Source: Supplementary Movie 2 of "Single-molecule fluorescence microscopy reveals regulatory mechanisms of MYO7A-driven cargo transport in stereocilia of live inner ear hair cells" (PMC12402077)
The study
The authors develop a light-sheet (diSPIM) method to follow single fluorescently labelled proteins in stereocilia, the F-actin-based protrusions on the apical surface of hair cells. They use cultured vestibular sensory epithelia (utricles and saccules) from newborn mice, transfected by gene gun, mainly to study how the unconventional myosin MYO7A behaves.

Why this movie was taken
It is one of the reference recordings made before imaging myosins; a companion movie shows HaloTag alone. A vestibular hair cell (postnatal day 2) expresses HaloTag fused to human β-actin, sparsely labelled with 0.01 nM JFX554 HaloTag ligand so that individual puncta can be seen. Single channel, one plane, shown in inverted grey (dark = fluorescence). Magenta circles were added by the authors to mark representative puncta. One image every 1 s, 100 ms exposure, 561 nm excitation at about 0.2 kW/cm²; clock from 0 to 179 s. Scale bar 5 µm.

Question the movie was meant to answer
How do individual HaloTag-actin puncta behave over time in a hair cell, in position and in brightness?

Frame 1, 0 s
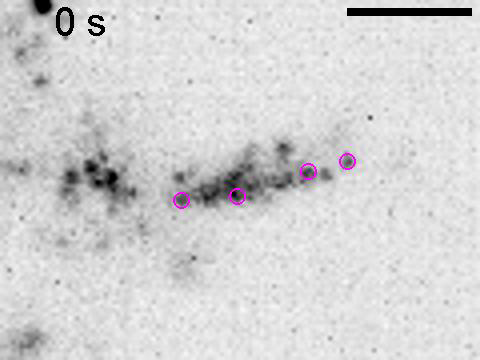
A vestibular hair cell detects head movement with its hair bundle, a staircase of stereocilia, each packed with parallel, crosslinked actin filaments whose barbed ends point toward the tip. The stereocilia taper at their base and root in the cuticular plate, an actin meshwork beneath the apical membrane. In earlier mouse utricle work the stereocilium core was very stable and new actin was added only near the tips, while proteins not bound to the core reached the shafts by diffusion (PMC4411292). In the companion recording of HaloTag alone, unbound molecules still show up as spots in single 100 ms exposures. A spot in one frame therefore does not prove that HaloTag-actin is built into a filament; staying put would.

Here the labelled actin already occupies an elongated, tapering array about 7 µm long, which is probably the bundle seen from the side with its tips pointing away from the cell body. Puncta overlap densely along its proximal and middle parts and stand apart toward the distal end. A separate cluster beyond a sparse gap probably lies in the apical cell body or cuticular plate. The four circled puncta sample the array from near its base to its far end.

Only a small fraction of the actin carries dye, so dark stretches are not actin-free, and darker spots may contain several molecules. One frame cannot reveal motion: incorporated actin should hold position and vanish in abrupt steps if single dyes bleach, whereas filament turnover or flow would displace, remove or add puncta.

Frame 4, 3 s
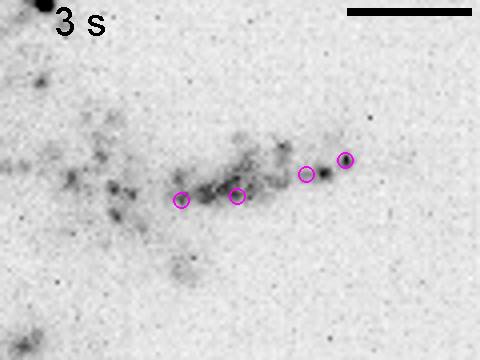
The actin array of the hair bundle stays in place while fluorescent material in the cell body rearranges within seconds. Along the bundle, the two proximal circled puncta and most of their neighbours keep their positions, as expected if HaloTag-actin is locked into crosslinked filaments, though 3 s is too short to exclude slow turnover.

Brightness is less steady distally. One circled punctum fades to near background between 1 and 2 s and is still faint at 3 s, while the two spots beyond it darken. Abrupt loss suits bleaching or blinking of one or a few dyes, but the opposite changes nearby could also come from the thin stereocilia shifting slightly through the focal plane.

In the cell body, a dense patch at 0 s loosens by 1 s, another appears at 2 s, and that is gone by 3 s, although a few spots persist. That is too fast for filament turnover. HaloTag-actin not held in filaments is the simplest source, since unbound HaloTag in the companion recording also changes place from frame to frame; mobile carriers or aggregates are possible. The earlier cuticular plate reading therefore cannot cover the whole cluster.

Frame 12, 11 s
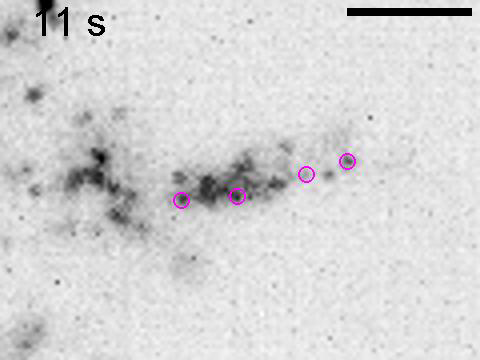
The hair bundle's actin stays anchored while labelled material in the cell body keeps moving, a contrast that now holds over 11 s. Both proximal circled puncta remain within their circles and have not lost signal, and the dense array around them keeps its outline despite flicker. This fits HaloTag-actin held in crosslinked filaments, with no resolvable flow along the core.

The two distal spots dim together between 3 and 4 s; the outermost then partly recovers from 7 s, while its neighbour remains weaker. Recovery rules out permanent bleaching as the whole explanation for the outermost spot, so blinking or slight stereocilium movement through focus is likelier. The third circled punctum stays mostly faint, consistent with bleaching but not proof of it.

In the cell body, spots appear and regroup from second to second, forming a connected patch by 11 s, while one isolated spot drifts about 0.6 µm in 8 s. Unincorporated HaloTag-actin, or mobile particles carrying it, would do this. Several spots near the bundle base persist, however, and may be tethered or in the cuticular plate.

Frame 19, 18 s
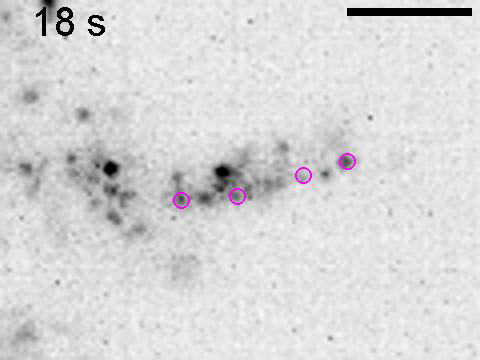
The bundle's actin core still looks anchored, but it now seems to share its space with a mobile pool. A compact, intense spot appears in the proximal bundle at 16 s and, if it is the same particle each time, moves about 0.6 µm obliquely toward the distal end by 18 s. Core actin should not travel at roughly 0.3 µm/s, so this is unincorporated material within or overlying the bundle: several labelled molecules together, or separate brief arrivals close to one another. The earlier split between a fixed bundle and a mobile cell body was therefore too clean.

The proximal circled punctum dims and recovers in place, favouring blinking or focus changes over unbinding. The second fades gradually after 14 s and is weak by 18 s. One dye bleaching would give a step, so slight defocus or loss of overlapping mobile signal fits better. Distally, the third circled position and its neighbour shift together by just over 0.1 µm toward the base while the outermost spot stays put, perhaps one stereocilium moving slightly.

In the cell body, spots keep regrouping; one intensifies abruptly at 18 s, probably by clustering or entering focus.

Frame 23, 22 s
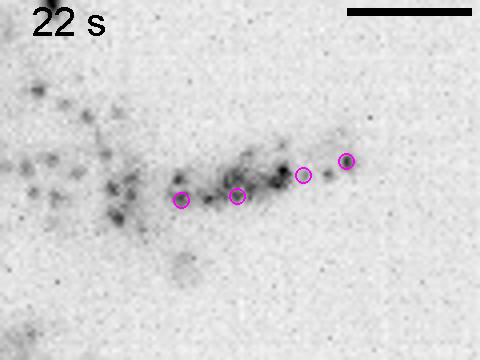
The hair bundle keeps an anchored actin population while mobile labelled material passes through or over it. The second circled punctum, faint at 18 s, reappears at the same position by 20 s and is still there at 22 s. Permanent bleaching is therefore excluded for that dip; blinking or focus changes suit better, although labelled actin newly arriving there or overlapping mobile signal could contribute.

The intense particle barely moves by 19 s, shifts about 0.5 µm distally by 20 s, then appears weaker and closer to the second circle at 21 s. This uneven path weakens the case for steady transport. A new dark pair about 1.8 µm farther distally at 22 s cannot be linked to it confidently.

The two outermost spots dim together at 20 s and recover by 22 s, again favouring focus or stereocilium movement. The third circled site stays faint.

In the cell body, the intense spot of 18 s is gone by 19 s and others scatter, yet one near the bundle base holds position, probably tethered in the cuticular plate.

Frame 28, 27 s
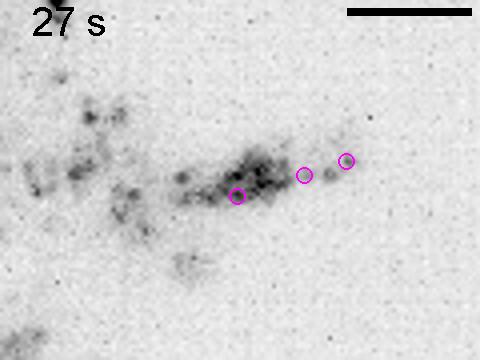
The mid-bundle gains labelled material within a few seconds while one basal actin punctum drops below clear detection. The proximal circled punctum is weak from 23 s, partly recovers in place by 26 s, then loses its circle at 27 s, leaving only diffuse signal there. An unmarked spot about 0.9 µm away persists, so a general focus shift is unlikely. After this flickering, another dark state, bleaching or unbinding are all possible; core turnover cannot be inferred from one loss.

Around and distal to the second circled punctum, intense spots change position each second and merge into a denser patch from 25 s. Filament assembly deep in a crosslinked core should not do this. HaloTag-actin that is unbound or only loosely bound, perhaps with mobile particles, probably accounts for it, while the second punctum stays put beneath this changing signal.

The outermost punctum dims but holds position, and the third site is mostly faint, with a brief rise at 24 s. Cell-body spots keep regrouping; the most intense one near the bundle base at 22 s is no longer distinct by 27 s, which weakens the tethered reading for that spot.

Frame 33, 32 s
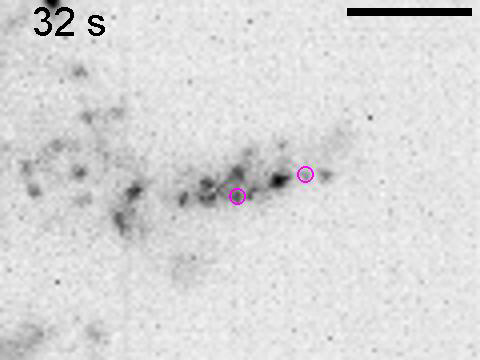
The distal bundle loses an anchored actin punctum, while the mid-bundle's extra labelled material disperses. The outermost circled punctum, in place since the start, is still distinct at 28 s, then vanishes with its circle at 29 s and has not returned by 32 s. Its neighbour darkens at 29 s, so uniform defocus is unlikely. This single-step loss best suits bleaching or a long dark state of one or a few dyes; unbinding or local stereocilium movement remains possible. The unmarked basal spot, also held since the start, is likewise lost in one step between 27 and 28 s.

The proximal circled site was not finished at 27 s: signal returns within about 0.2 µm at 28 s and flickers there to 32 s, as a blinking dye or a second nearby label would. The third site darkens briefly at 28 s, and the second circled punctum stays put but is weaker at 32 s.

The dense mid-bundle patch thins by 31–32 s, supporting a mobile pool over stable filaments. An intense proximal spot at 28 s may be the one about 0.5 µm away at 30 s; a strong distal spot at 32 s cannot be confidently linked to it.

In the cell body, a dense patch lasts one second, yet one spot holds position until 31 s, so some material is probably transiently tethered.

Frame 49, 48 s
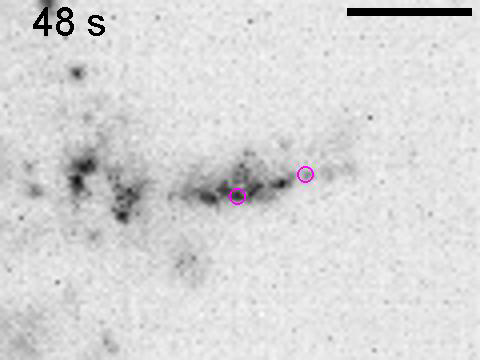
The bundle keeps its two remaining circled actin sites for another 16 s, while the material around them is repeatedly redistributed. The second circled punctum holds position and is intense again at 48 s, as expected if HaloTag-actin is locked into crosslinked filaments. The third site becomes distinct in place for a single frame at 43 s and is faint again at 44 s, so the permanent bleaching I suggested for it is now unlikely. Its distal neighbour is also strong at 43 s but stays so at 44 s and fades only gradually to 48 s. The two do not rise and fall together, so blinking or a brief visit by labelled actin explains the third site better than one stereocilium moving through focus.

The strong distal spot of 32 s is gone by 35 s, and labelled material thickens above the second punctum at 43–45 s before thinning, so the mobile pool persists. What remains at the proximal circled site at 32 s is gone from 33 s.

In the cell body, patches form and disperse within seconds, but labelled material keeps occupying a zone near the bundle base, so some may be retained around the cuticular plate. An isolated spot farther off barely moves yet darkens by 43 s, so some cell-body material is also anchored.

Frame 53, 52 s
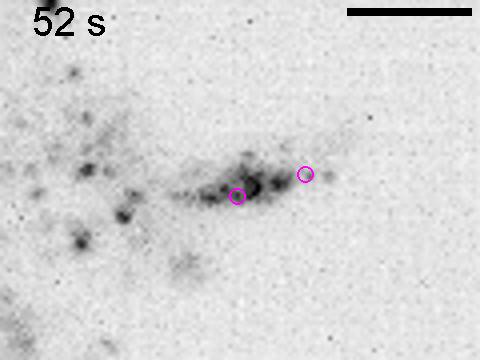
The cell body now shows both behaviours side by side: one labelled spot stays anchored near the bundle base while its neighbours regroup every second. That spot holds position in every frame from 48 to 52 s as the looser material beside it thins and re-forms, so it is probably tethered in or near the cuticular plate. Deeper in the cell, a two-lobed patch breaks up by 49 s, an intense compact spot stands there at 50–51 s, and it weakens by 52 s. Another spot becomes prominent at 51 s and persists. Unincorporated HaloTag-actin or mobile particles clustering or crossing the focal plane would explain this; filament growth would not.

In the bundle, the second circled punctum keeps its site, dipping at 49 s and recovering by 52 s. An intense spot appears farther distally at 51 s, and by 52 s a dense patch lies just distal to the circle, so mobile signal may be contributing to the punctum's brightness. The third site stays faint while its distal neighbour regains a little contrast, so again the two do not follow a shared focus shift; independent dye blinking is possible.

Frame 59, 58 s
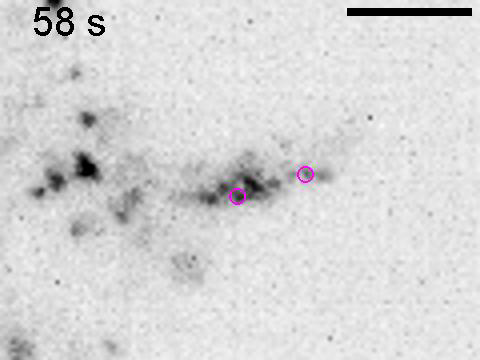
The cell body gathers labelled material into compact clusters, while the bundle's basal actin array keeps its place. One cell-body cluster spreads into a loose patch at 54–55 s, then condenses at the same site by 56 s. At 57 s a second intense spot lies about 1.3 µm away on the bundle side. By 58 s that spot is gone and the first cluster is larger and darker, so they may have merged, though movement through focus could look the same. Mobile label meeting at a retention site remains likelier than filament assembly.

The spot near the bundle base fades but leaves signal at its site, which still suits tethering with dye loss or blinking.

In the bundle, the second circled punctum stays put as the neighbouring mobile signal thins. The third site turns intense for one frame at 53 s, without its distal neighbour doing so, and begins to darken again at 58 s. Blinking or brief visits by labelled actin fit this better than a focus shift.

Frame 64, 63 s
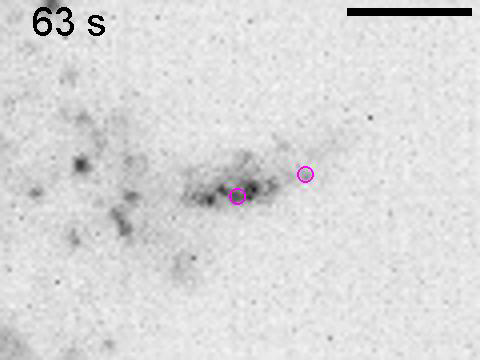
The large cell-body cluster of 58 s is not a lasting assembly. It loses most of its signal by 59 s, returns as a two-lobed body beside a second spot at 60 s, loosens again at 61–62 s and is one compact spot at 63 s, all within a few tenths of a micrometre. The merger I suggested is therefore less secure: material repeatedly visiting a retention site, or a loosely held cluster moving through focus, fits better. A patch nearer the bundle base likewise thickens at 60–61 s, then breaks into smaller spots. Another spot holds position until 62 s and is barely visible at 63 s, probably tethered material losing dye signal or leaving focus.

In the bundle, the second circled punctum keeps its site but weakens as surrounding signal thins, so mobile material probably added to its brightness. The third site, already darker at 58 s, is intense at 59 s and faint again at 60 s, while its distal neighbour weakens, supporting blinking or brief visits over a shared focus shift. By 63 s both are near background.

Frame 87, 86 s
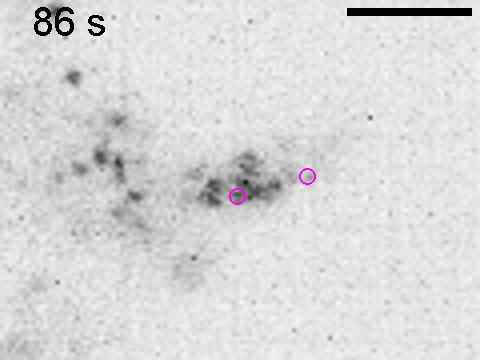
The cell body clears and refills its mobile labelled material, while a site near the bundle base keeps its signal. The large cluster is intense again at 67 s but almost gone by 71 s, when the bundle remains strong, so a whole-cell focus or illumination change is unlikely. By 74 s a compact spot stands about 1.5 µm nearer the bundle. It holds position to 82 s, and two spots lie there by 86 s. Mobile label pausing at retention sites still fits. Signal nearer the bundle base stays within about 0.2 µm throughout, although its surroundings thicken and thin, supporting tethering in or near the cuticular plate.

In the bundle, the second circled punctum remains fixed while neighbouring material redistributes; a second densely labelled site about 1.1 µm nearer the base also keeps its place, as incorporated actin would. The third site darkens for a frame at 71, 78 and 83 s. Between these, a spot about 1.1 µm distal to it lasts from 72 to 75 s. At 76 s neither position holds a distinct spot, so a single particle moving toward the base is not needed; separate brief visits or blinking fit better, and the third circle is weaker evidence for incorporated actin.

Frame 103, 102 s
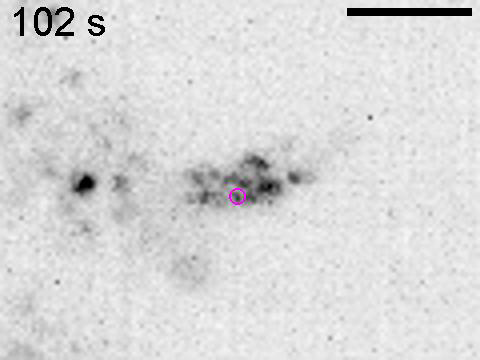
The bundle loses its third tracked punctum while the cell body's mobile material condenses into one cluster. The third site is faint from 86 s, darkens in place at 97 s, weakens, darkens again at 101 s, and by 102 s has lost both signal and circle. A compact spot now lies about 0.5 µm toward the base; one visiting particle moving along a stereocilium could explain this, but so could bleaching or unbinding plus a separate arrival. The second punctum stays fixed. An unmarked spot about 1.2 µm away also holds position from 94 to 99 s, consistent with stable core actin.

In the cell body, the signal nearest the bundle base keeps its place until 97 s, lies slightly displaced at 99 s and is gone by 102 s, so any tether was temporary or its dyes bleached. The isolated distant spot fades without moving, which suits dye loss. Meanwhile, an intense cluster stands at 102 s where smaller spots lay at 94 and 97 s, again favouring transient retention of mobile label, though entry into focus remains possible.

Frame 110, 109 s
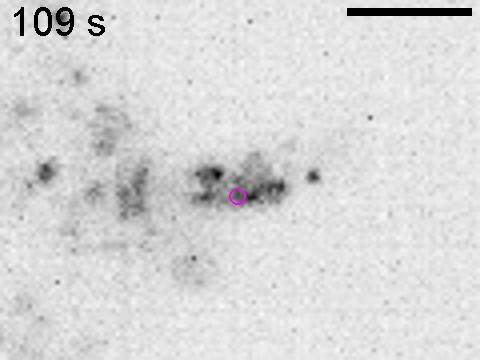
The cell body disperses its 102 s cluster within a second, so that condensation was momentary. A smaller spot lies about 0.4 µm from its site at 103–104 s, several compact spots stand apart at 107 s, and by 109 s labelled material forms a diffuse patch nearer the bundle base. Such rapid regrouping is too fast for filament assembly and suits unincorporated HaloTag-actin or mobile particles; the diffuse patches may be label moving during the exposure or lying out of focus.

In the bundle, a spot close to the former third site reappears weakly at 103 s, becomes intense by 104 s and stays within roughly 0.2 µm through 109 s. Holding for several seconds suggests label bound to a stereocilium, either newly captured or becoming detectable again; its link to the spot nearer the base at 102 s is uncertain. The site's lost circle therefore did not mean lasting loss of signal there.

An intense mid-bundle spot shifts between 103 and 104 s and is gone by 106 s. The second punctum's site keeps signal, but dense neighbouring material makes its identity less secure. The unmarked spot about 1.2 µm from it is still in place.

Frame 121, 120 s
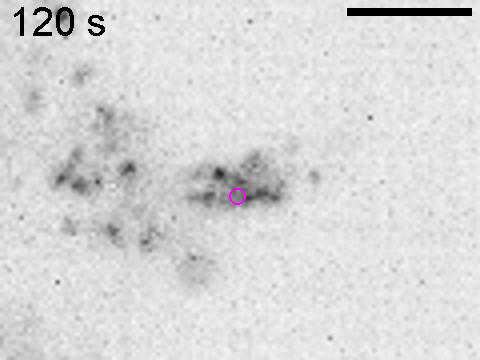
The hair bundle keeps its actin core anchored while a distal punctum that had been held for about 11 s is lost. The spot near the former third site stays intense through 114 s and is still strong at 115 s. Between 115 and 116 s it loses most of its signal in one step, and only a faint remnant lies near its old position to 120 s. The rest of the bundle stays strong, so general defocus is unlikely. Like the outermost circled punctum, it held still and then dropped abruptly, which suits one or a few dyes bleaching or entering a dark state; unbinding also fits.

More proximally, an unmarked punctum about 1.2 µm from the circle holds position from 111 to 120 s, close to the stable spot seen at 94–99 s, which supports incorporated actin. The circled site keeps only modest signal as neighbouring material thins, so its identity remains uncertain.

In the cell body, compact spots at 113 s are mostly dispersed at 114 s, the pool is diffuse at 116 s, and separate spots stand across the region by 120 s. This repeated dispersal and regrouping still suits a mobile pool, partly moving through focus.

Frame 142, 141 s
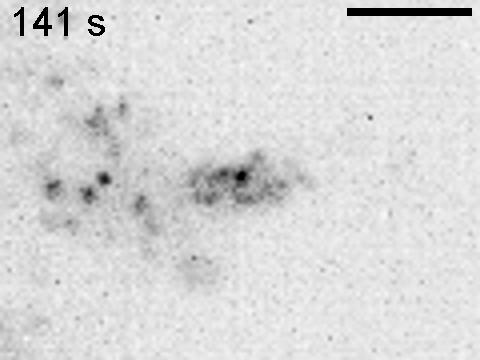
The hair bundle dims as a whole and partly recovers, without losing its basic layout, while the last circled actin punctum drops out. The array is strong through 127 s, weaker and more diffuse by about a fifth at 130–138 s, and stronger again by 141 s, so bleaching cannot account for most of the dimming. The cell body's diffuse signal and a separate labelled structure beside the cell dim by a similar fraction, so a shared change in focus or excitation fits better than a tilt of the bundle or a loss of its actin. Part of the rise at 140–141 s comes from a new arrival in the bundle.

The unmarked proximal punctum fades with the array but stays at its site, now for about 45 s, supporting actin built into the core. The circled site still has weak signal at 138 s and loses its circle and distinct punctum at 139 s. Bleaching, blinking or unbinding could explain that. A new intense spot at 140 s lies within about 0.3 µm at 141 s, about 0.9 µm distal to the unmarked punctum, and is probably mobile label.

Cell-body spots disperse at 124 s while the bundle is strong, so focus alone does not explain their regrouping.

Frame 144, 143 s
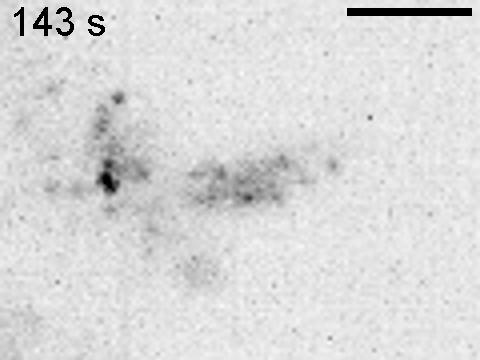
The cell body's mobile material collapses onto one retention site within a second, while the hair bundle sheds a visitor and keeps its anchored actin. At 141 s three compact spots stand deep in the cell body and a fourth nearer the bundle. By 142 s one of the deep three is larger and darker in place and the others have nearly gone, so mobile label may have joined it, though leaving focus would look similar. By 143 s it is elongated, with a second lobe about 0.7 µm away, more like several particles or molecules held together than one growing assembly.

The intense bundle spot of 141 s is gone by 142 s, supporting a brief visitor, although dye loss remains possible. The unmarked proximal punctum stays at its site, distinct at 142 s and weaker at 143 s, as expected for core actin. A weak spot appears near the distal end at 143 s; one frame cannot separate labelled tip actin from another visitor.

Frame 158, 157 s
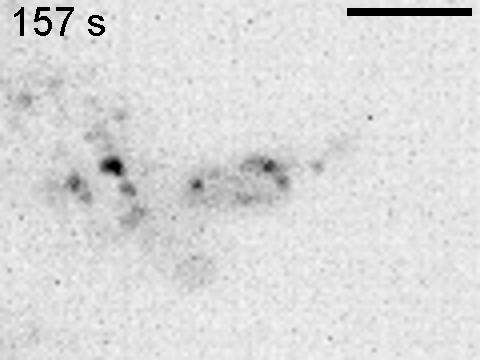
The cell body now holds labelled material at one site for far longer than before, while the hair bundle receives a new wave of visitors. A compact cluster stays within about 0.6 µm from 143 to 157 s, yet its lobes keep changing from two spots to a bent, then a single body, and surrounding patches come and go. Several particles or molecules loosely retained together would do this, perhaps with exchange. My emphasis on brief retention was therefore too general.

In the bundle, the grainy array keeps its outline through 152 s. Signal at the upper-edge core punctum's site intensifies for single frames at 144 and 149 s, so new label or a recovering dye overlaps it there. At 155 s an intense mid-bundle spot appears; at 157 s one lies about 1.3 µm farther distally, with neither distinct at 156 s, so a second arrival is at least as likely as one moving particle. A distal neighbour nearly holds position from 155 s. The core punctum, still detectable at 153 s, is not distinct at 157 s.

The 143 s distal spot is gone by 145 s, favouring a visitor. The faint streak beyond the array, present since the first seconds, probably marks a thin, taller stereocilium.

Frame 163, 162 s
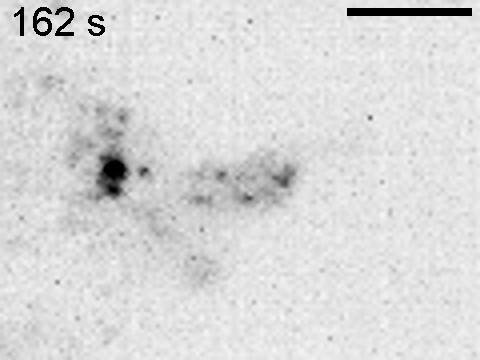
The cell body's long-held cluster becomes much larger and darker within one second, while parts of the hair bundle look anchored again. The cluster changes shape but stays within about 0.2 µm from 157 to 161 s; by 162 s it is much larger, with a second lobe about 0.8 µm away, though the display is saturated there and the amount cannot be measured. The bundle does not darken with it, so brighter illumination is unlikely. Patches beside it thin as it grows, so mobile label may have joined it, though material rising into focus would look similar. Filament assembly is unlikely to be this fast.

In the bundle, the intense visitor of 157 s near its base is gone by 158 s. The distal neighbour keeps its site throughout, and the upper-edge core punctum is distinct again at its old place by 159–160 s, consistent with actin built into the core and an intermittently dark dye. A sharp point on the lower edge also looks fixed, but it is a detector defect lying over the bundle and does not count as anchored actin.

The streak beyond the array persists to 160 s, supporting a thin, taller stereocilium; a spot on it intensifies at 161 s and is gone by 162 s, as would a brief visitor or blinking dye.

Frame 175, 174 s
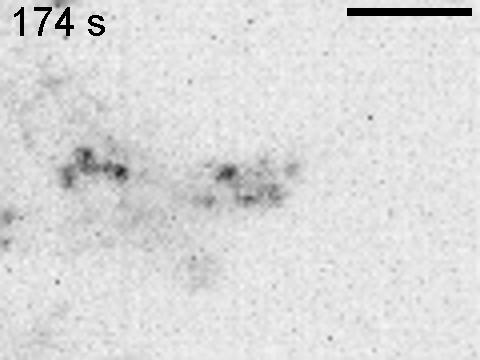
The cell body's sudden enlargement lasts only a second, but the retention site keeps holding some label. By 163 s the cluster is back to about its size of 161 s; it is a chain of smaller lobes at 164 s, one compact body at 166 s and a bent chain again at 170 s, mostly within about 0.5 µm. By 174 s it forms a chain about 2 µm long reaching away from the bundle, with its bundle-side lobe still at the old site. Several particles or molecules loosely held together, moving in and out of the focal plane, fit better than a lasting merger or filament growth.

In the bundle, the upper-edge core punctum is still found at its site through about 173 s, further supporting incorporated actin. The lower edge keeps diffuse labelled signal, but its sharpest point is a detector defect. The distal neighbour holds until 172 s, after about 17 s in place, and is lost by 174 s. The streak beyond the array carries a spot at 164 and 168 s; a spot 0.6–0.7 µm nearer the base at 172 s could be the same particle moving or another visitor. A spot near the upper edge, about 0.3 µm distal to the core punctum, intensifies at 174 s, probably a separate label.

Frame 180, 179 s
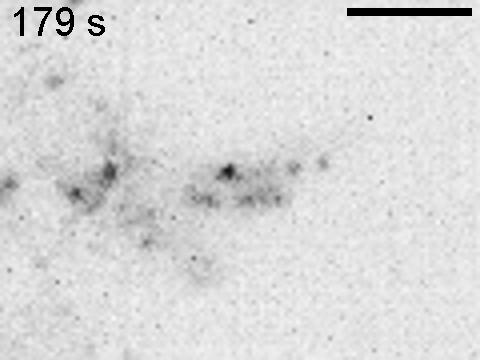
The hair bundle ends the recording with its actin layout intact, while brief labels still appear toward the tips. The intense spot near the upper edge stays within about 0.1 µm from 174 to 179 s and is briefly resolved beside the older core punctum at 177 s, so it is a second, held label, either core actin or a bound particle. The lower edge keeps diffuse signal. Distally, a spot intensifies at 177 s, one lies about 0.6 µm farther toward the tip at 178 s, and one another 0.7 µm out at 179 s, while signal remains at the first place. This looks like transport at roughly 0.6 µm/s, but stepwise sequences of this kind are no commoner tipward than baseward in the distal bundle over the whole recording, so separate arrivals explain it as well.

The cell-body chain compacts at 175 s, reopens at 176 s and splits by 177 s. At 178 s most signal lies over 1 µm deeper, leaving little at the retention site; by 179 s two spots stand about 1.6 µm apart. This supports several loosely held particles or molecules.

Overall, some bundle labels keep position while flickering, as incorporated actin would, amid a mobile pool; brightness alone cannot separate dye behaviour from turnover.

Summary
The hair bundle carries a stable actin scaffold, with more mobile labelled material in and around it. In earlier mouse utricle work, stereocilia cores were stable and new actin was added only at the tips (PMC4411292). Here the bundle's broad layout lasts from 0 to 179 s, while single sites flicker and drop out and its total signal falls by about 40%, as cumulative bleaching would cause. The outermost circled punctum is lost in one step at 29 s. The proximal one loses its circle at 27 s, though signal flickers there to 32 s. The third darkens intermittently until its circle goes at 102 s. The second keeps its site until about 138 s, less distinct after about 104 s. The upper bundle drifts a few tenths of a micrometre distally late on, as does a neighbouring structure, so this is specimen movement rather than actin flow.

Mobile material thickens the mid-bundle at 25–30 s, and intense spots come and go later. Bundle, cell body and a neighbouring structure all dim by about a fifth at 130–138 s, so focus or excitation changed briefly. In the cell body, spots regroup within seconds, but one cluster is retained from about 142 s, looks much larger for one frame at 162 s and breaks up by 177–178 s.

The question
Largely yes. Many HaloTag-actin puncta in the bundle stay within one or two tenths of a micrometre for seconds to over a minute, with no steady flow, as actin incorporated into filaments would. About half of the bundle's spots have a spot within 0.16 µm one second later, against about a third in the cell body and 11–16% for HaloTag alone in the companion recording. The second circled punctum shows this best, with an unmarked one held from about 94 to 173 s. Brightness fluctuates and often ends in one step: the outermost punctum between 28 and 29 s, an unmarked basal one between 27 and 28 s, a distal one between 115 and 116 s. Bleaching or dark states of single dyes are likely but unproven, because focus, unbinding and overlapping mobile label can look the same. Other puncta move or visit briefly (16–21 s, 140–141 s), so not all behave like core actin.

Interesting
First, signal recurs near the third circled site (43, 53, 58–59, 71, 78, 83, 97, 101 and 104–115 s), far more often than at most neighbouring distal positions. It may be a binding spot on one stereocilium, perhaps near a tip, or one blinking dye. Confidence is moderate for recurrence, low for cause. Two-colour sparse labelling would separate new arrivals from blinking, with a tip marker to place the site.

Second, one cell-body site holds a changing cluster from about 142 s to 177 s. It may be unincorporated HaloTag-actin, aggregates, or endosomes or lysosomes holding label or free dye. I am fairly sure of the retention, but not of the identity. Organelle markers, ligand on non-expressing cells and microtubule or actin drugs would help.

Third, a spot seems to step tipward at about 0.6 µm/s at 177–179 s. Such sequences are as common toward the base and occur with HaloTag alone, so transport is not shown. Faster imaging with a co-labelled myosin, and motor-dead mutants, would test whether any actin rides a motor.

